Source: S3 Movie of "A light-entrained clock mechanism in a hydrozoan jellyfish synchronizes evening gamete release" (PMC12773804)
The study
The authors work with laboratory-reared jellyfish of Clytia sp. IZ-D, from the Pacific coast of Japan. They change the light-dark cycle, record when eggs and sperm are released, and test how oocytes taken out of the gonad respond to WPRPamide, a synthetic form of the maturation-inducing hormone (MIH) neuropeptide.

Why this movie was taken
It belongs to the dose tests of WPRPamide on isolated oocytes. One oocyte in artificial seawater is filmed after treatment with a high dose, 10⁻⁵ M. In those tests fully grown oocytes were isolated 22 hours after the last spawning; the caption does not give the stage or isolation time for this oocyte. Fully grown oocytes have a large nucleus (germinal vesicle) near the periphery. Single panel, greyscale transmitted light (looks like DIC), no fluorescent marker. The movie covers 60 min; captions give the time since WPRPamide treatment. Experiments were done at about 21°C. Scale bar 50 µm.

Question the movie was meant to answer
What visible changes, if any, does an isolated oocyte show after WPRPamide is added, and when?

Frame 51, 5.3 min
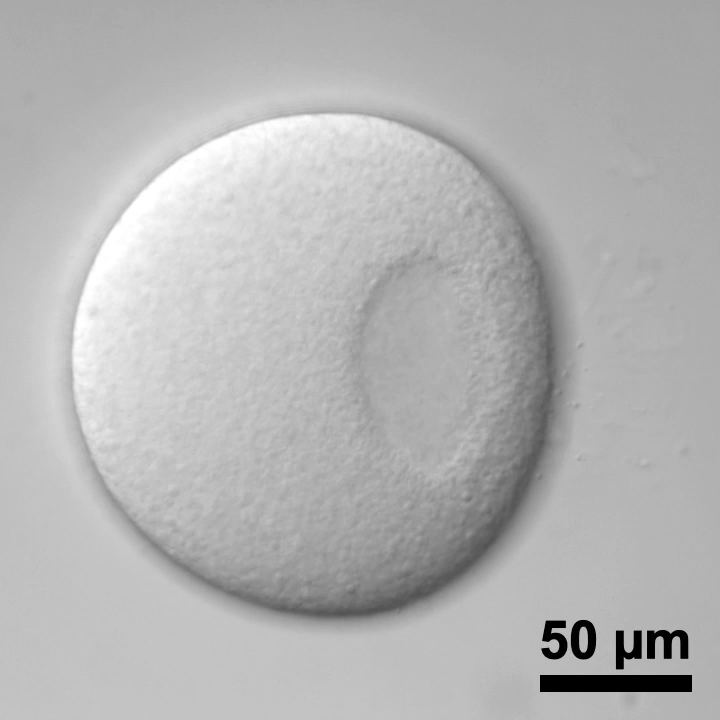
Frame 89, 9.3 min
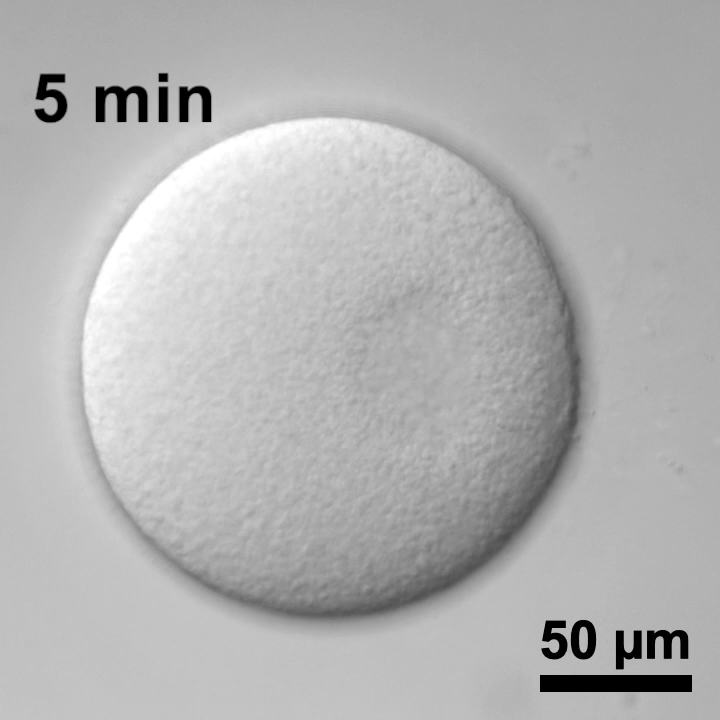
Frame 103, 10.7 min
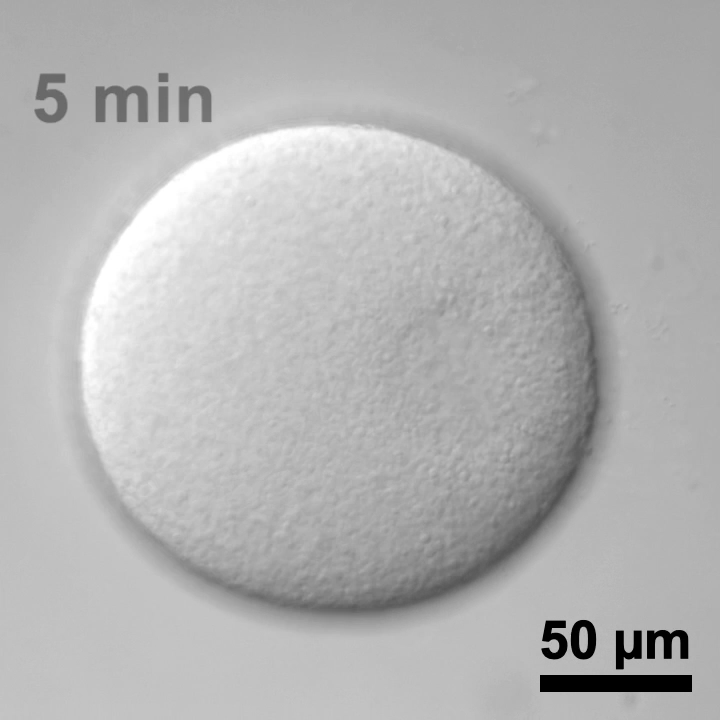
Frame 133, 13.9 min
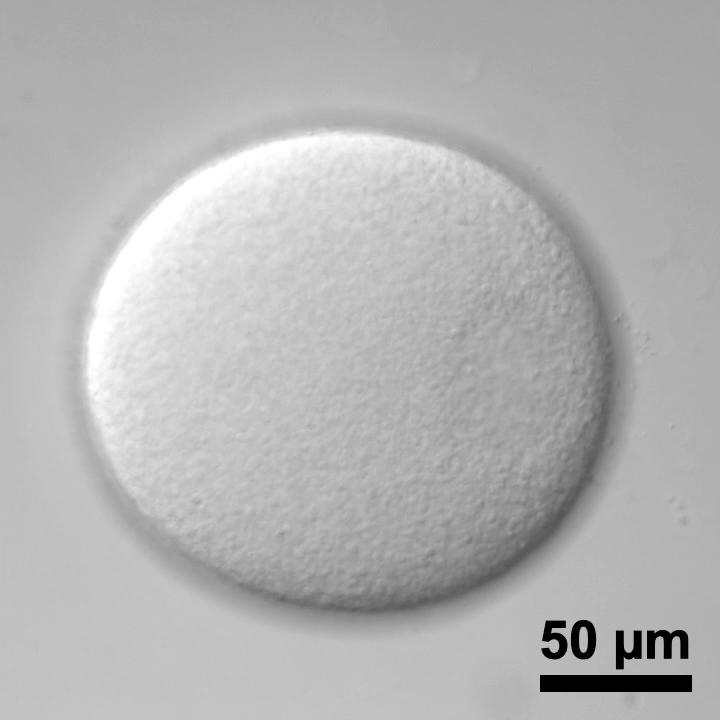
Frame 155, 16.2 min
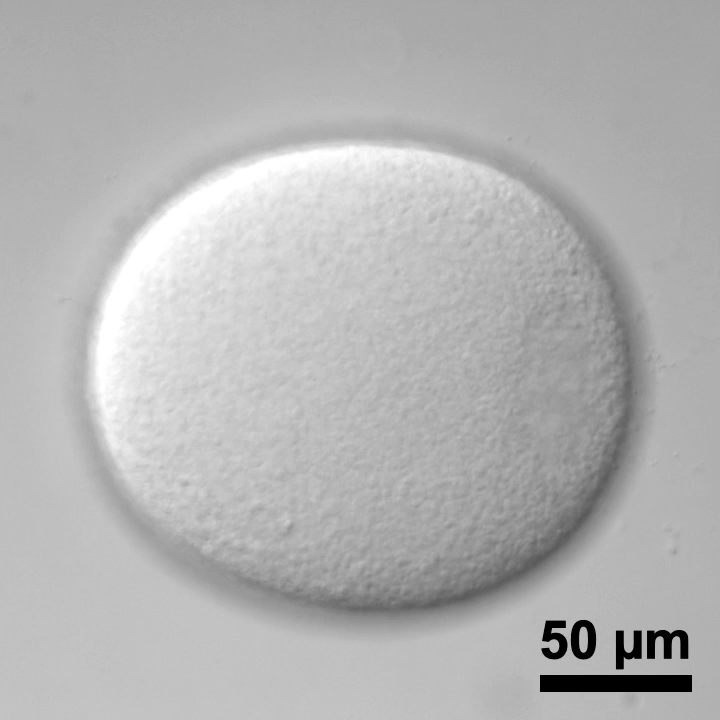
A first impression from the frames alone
A coherent yolk-poor patch persists without an envelope and travels to the animal cortex. Seen: a smoother patch with no continuous border stays recognisable for about 10 min of frame time. Its centre moves from about 50 to 13 µm below the surface, flattens parallel to the cortex, and disappears where both polar bodies later form. Its persistence suggests that something resists granule entry. Known: starfish oocytes use an actin network in the nuclear region to move chromosomes. Inference: a similar actin or microtubule structure may exclude yolk and carry chromosomes here. Chromosomes are not visible.

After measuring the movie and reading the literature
Flowing yolk carries nuclear remains to egg's edge
In the one jellyfish egg cell filmed, the clear remains of the broken-down nucleus move to the edge near where the polar bodies later form, and the yolk just behind them moves at the same pace, so the movement is mainly a flow of the cell's whole interior and not a special carrier.

When a jellyfish oocyte resumes meiosis its large nucleus dissolves, and the chromosomes must reach the animal cortex, where polar bodies are cast off. The first reader saw a yolk-poor remnant travel there and suggested a cytoskeletal structure that excludes yolk and carries chromosomes. In the one oocyte available (1 of 1) I confirm the travel, not the inference. Repetition, chromosome position and the driving force could not be tested.

The movie holds 76 distinct images. After breakdown a smoother region remains; its vegetal edge lies 73 µm from the animal surface at frame 94 and 27 µm at frame 184. It flattens and is lost near the future polar-body site. Its coherence is modest: contrast is weak by frames 109-132, and it is not an outlier against the rest of the oocyte.

The discriminating measurement is yolk outside the patch. Between frames 102 and 184 the edge advanced 42 µm. Yolk starting 6, 11 and 23 µm behind it advanced about 41, 40 and 36 µm, with correlation above the null in 11 of 11 steps. A noisier single-window version gave scattered, smaller advances, 26-34 µm for yolk 11-23 µm behind; I prefer the averaged one because it has a null and a forward-backward check. Across the oocyte, motion relative to the cell midpoint was +43 µm on the axis and about -20 µm at both sides, and yolk under the animal cortex spread sideways: a fountain. The cell lengthened from 156 to 180 µm; later it flattened and the flow reversed before the first polar body. Controls: frames in reverse order gave the mirror image, a quiet late interval at most 2 µm, and the untreated S4 oocyte no organised stream. Rotation and drift do not give this symmetric, opposed pattern.

The remnant is therefore mainly carried by bulk flow (about 85%). That cortical contraction drives the flow is inference from starfish. A scaffold inside the patch is not excluded; chromosomes, actin and microtubules are invisible.

In the passages read, the source paper uses this movie for timing only; Fig 5B shows a faint remnant without comment. The nearest opened paper describes starfish yolk flowing to the animal pole and back under cortical contraction; starfish also have a chromosome-moving F-actin network, and Xenopus nuclear contents rise to the animal pole. What is left as new is a hydrozoan example with nuclear remnant carried along. Decisive tests: image DNA, F-actin and yolk together in several oocytes, and ask whether blocking cortical contractility stops flow and chromosome arrival alike.

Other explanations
1. Actin or microtubule scaffold towing the patch (first reader), about 7% as the main driver. For: a starfish nuclear-region F-actin network contracts toward the animal pole and carries chromosomes (PMC5788506). Against: yolk outside the patch matches the edge's speed (60.6-61.1 against 61.5 µm) and the flow reaches at least 36 µm behind it. Not excluded: a scaffold that keeps yolk out or moves chromosomes within the patch, or cytoskeletal pulling on the whole cytoplasm.

2. Slow 3D rotation, about 4%. For: it could help the patch leave focus. Against: rigid rotation shifts one focal plane about equally across its width (or antisymmetrically if in-plane); the measured profile is symmetric, +43 on the axis and about -20 at both sides, with sideways spreading under the animal cortex.

3. Focus change or stage drift, about 4%. For: rim halo grows over frames 102-222, refocus-like jump at 223, whole-field shift at 49-57. Against: distances are to the oocyte's own edge; jump 223 comes after the loss; drift cannot give opposed motion. Focus may affect patch contrast and time of loss.

4. By about frame 110 the patch is largely mixed and only a yolk front advances (about 25%, compatible with bulk flow). For: weak contrast at 109-132. Against: a pale region is again visible at 139-177.

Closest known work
Nearest: PMC6264906 (opened, passages), starfish surface contraction wave. Same: yolk-tracked flow from vegetal to animal and then back, axial length minimum-maximum-minimum, symmetric about the animal-vegetal axis, explained by cortical contraction. Differs: starfish; simulated tracers mostly return except near the animal pole; carriage of nuclear remnant is not mentioned in the passages read. Left as new: the flow in a hydrozoan oocyte, starting soon after breakdown, with nuclear remnant carried along.

PMC5788506 (opened, passages): starfish F-actin network carries chromosomes to the animal pole. Same: nuclear region to animal cortex after breakdown. Differs: labelled chromosomes and network; here outside yolk moves equally.

PMC7290932 (opened, passages): Xenopus nuclear contents rise to the animal pole ('white spot'); Clytia Mos1 regulates cortical spindle positioning. Same: end position. Differs: no flow in Clytia in the passages read.

PMC7053711 (opened, passages): Clytia MIH receptor; GVBD as a score only in those passages.

PMC10284390 (not opened; search summary only): zebrafish oocyte cytoplasmic reorganisation at GVBD, different mechanism.

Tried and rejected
- Texture-threshold outline: loose, sometimes caught the scale bar; used only for the late length trend.
- Circumferential texture z-score: finds the nucleus at frame 64 but not the later patch; counts against strong coherence.
- Texture-minimum tracker: jumps to about 61-65 µm at frames 192-199 and mostly stays deep, with no patch left; discarded.
- Single small-window 2D tracking: scattered, with poorly separated peaks; gave smaller yolk advances, partly against my reading. Replaced by averaged correlation with a null and forward-backward check.
- Tracks starting inside the patch (32-60 µm) jump and are not interpreted.
- First step at frame 94 erratic on the axis; advection compared from frame 102.
- At 28 µm depth sideways motion was irregular; only 14 µm depth is cited.
- First S4 control sampled one column set and accumulated 1-10 µm errors; repeated in blocks with a wider set. Columns lie vegetal to its nucleus.
- A bright cortical spot at frames 184-199 cannot be identified.

